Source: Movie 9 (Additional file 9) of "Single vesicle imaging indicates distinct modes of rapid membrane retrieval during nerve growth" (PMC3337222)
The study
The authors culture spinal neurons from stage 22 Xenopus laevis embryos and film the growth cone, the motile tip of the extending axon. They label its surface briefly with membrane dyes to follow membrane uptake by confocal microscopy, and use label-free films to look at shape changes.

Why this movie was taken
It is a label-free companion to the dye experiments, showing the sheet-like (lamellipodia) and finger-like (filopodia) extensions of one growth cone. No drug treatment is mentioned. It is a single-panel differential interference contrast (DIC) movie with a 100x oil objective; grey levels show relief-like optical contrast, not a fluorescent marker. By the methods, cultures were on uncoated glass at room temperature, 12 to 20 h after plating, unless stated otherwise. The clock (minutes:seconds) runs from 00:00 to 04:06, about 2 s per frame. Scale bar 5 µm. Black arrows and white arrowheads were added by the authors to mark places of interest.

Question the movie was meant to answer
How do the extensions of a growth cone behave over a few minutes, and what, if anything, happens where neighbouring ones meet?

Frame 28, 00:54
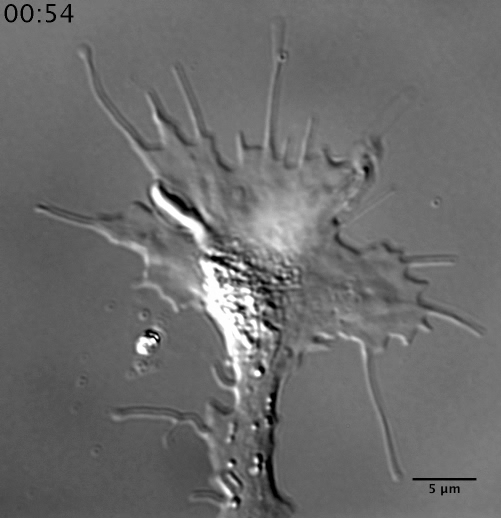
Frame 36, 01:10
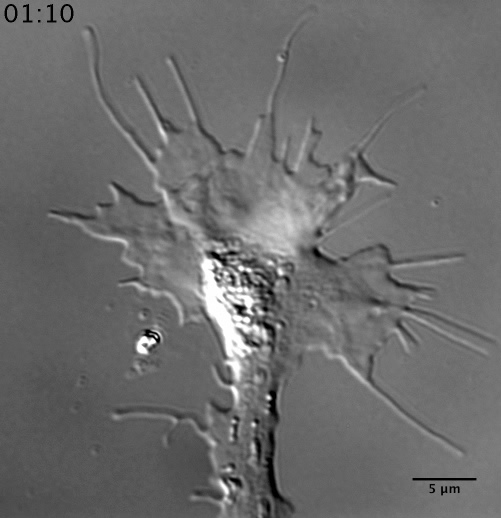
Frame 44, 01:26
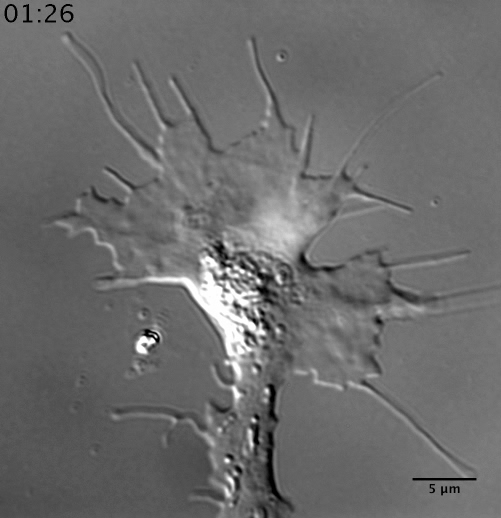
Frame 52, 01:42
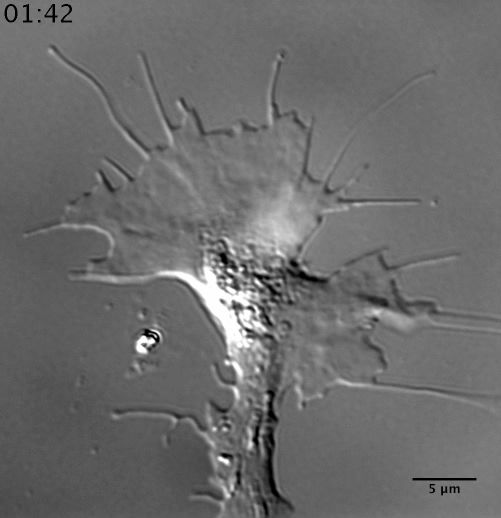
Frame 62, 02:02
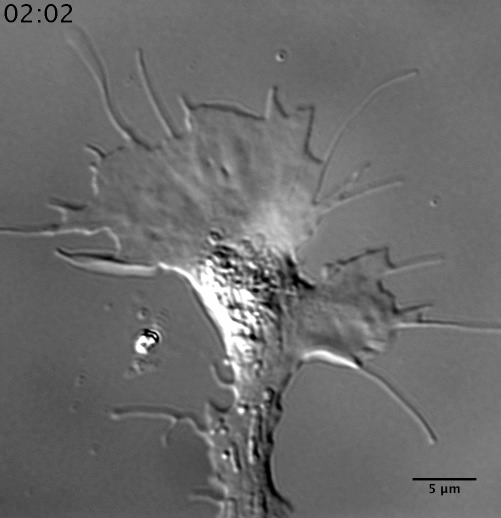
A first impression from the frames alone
A cluster of tiny rings appears after the wedge closes and joins the central domain. Seen in the close-ups: an irregular patch lies beside the vanishing ridge at 01:10, is a compact cluster of small ring-like bodies by 01:16-01:26, shifts a couple of µm or less inward, and blends with the central granules by about 01:42. The notes say only the first closure left something that could be followed, and suggest that overlap area matters. This cluster weakens that claim and gives a second case of contact followed by inward-moving bodies. Alternatives are crumpled membrane from the collapsing ridge, or organelles advancing from the central domain.

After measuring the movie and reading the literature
Tiny rings left behind when a fold closes
In one nerve growth cone, closing a gap between two membrane sheets left a small group of ring-like bodies beside the seam that drifted inward into the central granules within about half a minute, a second and unmarked example in this film of something the authors already describe in the same cell.

What could not be shown comes first. The film holds no dye, so uptake is untested; backward tracking fails once the thick ridge covers the site; and a shading test for fluid-filled lumens was inconclusive (12% of 41 control boxes as extreme).

What is seen is one event in one cell. As the left wedge between two lamellipodia closes, the ridge along it fades over about eight seconds and is almost gone at 01:10, when a flap-like outline and an irregular patch lie beside the remaining seam. Over the next twenty seconds the patch becomes a compact group of dark spots and light-centred rings spaced roughly half to one micrometre apart, rougher than nearly all other veil (1 of 41 control paths as rough). Drift and frame-difference checks argue against a splice or focus jump.

The group moves 2.0-2.5 µm inward in 24 s, at 5.0-6.4 µm/min, and merges with the central granules by about 01:42. Veil texture moves at about 5 µm/min, with wide spread, so passive carriage fits. Streaks in the kymograph start when the ridge vanishes and slope inward, which makes organelles advancing from the centre very unlikely.

Endocytic vacuoles are the likeliest reading, at about 65%. At the authors' marked site in this cell, sheets meet, the seam disappears and rings remain (Fig 6C). In the companion film of the same cell a ring beside a closing ridge moves inward (Fig 3B). Dye-labelled cells show vesicle rows at ridges and vesicles at contacts (Fig 2). Against it, rings followed only 2 of 3 sheet-to-sheet closures here: none were visible after the 03:34 contact, and two other ridges gave an ambiguous spot and nothing. No ring cluster was seen in the other DIC cell, which shows mainly filopodial contacts (Figs 4B and 5B). Crumpled unsealed membrane remains a real rival, at about one in five.

The paper does not mark this closure, but reports the class: endocytosis at ridges, lateral margins and lamellipodial contacts, with inward transport and fusion within one to two minutes. Vesicles emerging where lamellipodia disappear are also described in hippocampal growth cones, and ruffle collision is the main route to macropinosomes in macrophages.

The observation stands, and it is a second ring-leaving closure in this movie as the first reader said. It adds one unmarked example to the paper's own finding; the mechanism is untested here. Dye in the medium during DIC filming would settle whether the rings are sealed.

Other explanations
(1) Crumpled or folded surface membrane from the ridge, unsealed, carried by the same flow: about 22%. For: flap outline at frame 36, flow-matched speed, inconclusive polarity. Against: rings hold together for some 25-30 s and resemble structures the authors call vacuoles at the other site. (2) Pre-existing organelles uncovered when the ridge vanished: about 10%. For: the ridge masks the site before frame 36. Against: few control veil boxes are as textured (1 of 41), so a comparable cluster is rare in nearby veil. (3) Organelles advancing from the central domain: about 2%. Against: every streak that could be followed goes inward from frame 36; an earlier outward move hidden under the ridge is not strictly excluded. (4) Focus, compression or splice artefact: about 1%. Against: tracked in 15 or so consecutive frames, ordinary frame differences, stable background.

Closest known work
Nearest: PMC3337222 (opened; the source): same cell and same class, vacuole-like rings after lamellipodial contact, vesicles at collapsing ridges, inward transport. All that is left as new is one more unmarked site. PMC3737352 (opened): hippocampal growth cones; PIP3-labelled vesicles seemed to emerge where filopodia and lamellipodia disappeared, moved retrogradely to the central domain and suggested macropinocytosis; fluorescence under photoactivation, no ring cluster at a seam. PMC8355319 (opened): in macrophages most macropinosomes form by collision of adjacent ruffles and one ruffle area often yields several; different cell and method. Dailey and Bridgman (reference 35 of the source) was not opened; known only through the source.

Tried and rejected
DIC inversion on an assumed shear axis was streaky and not used. Polarity skew: cluster and authors' vacuoles lean negative, filopodia and axonal organelles positive, but individual cluster frames reach zero or above (e.g. frame 46) and control veil overlaps, so it is not evidence. Automatic central-domain front jumped between ridge and granules; discarded. S3 speed: the script's figure of 25 µm/min is wrong because it found only 31 px of the scale bar; the bar in the frame is about 128 px by eye, which makes the 79 px shift in 30 s roughly 6 µm/min; approximate and not used as a test. S3 backward tracking also fails at the ridge (score 0.53 at frame 12), so birth is not seen there either. Whether overlap area matters was not tested: too few closures.

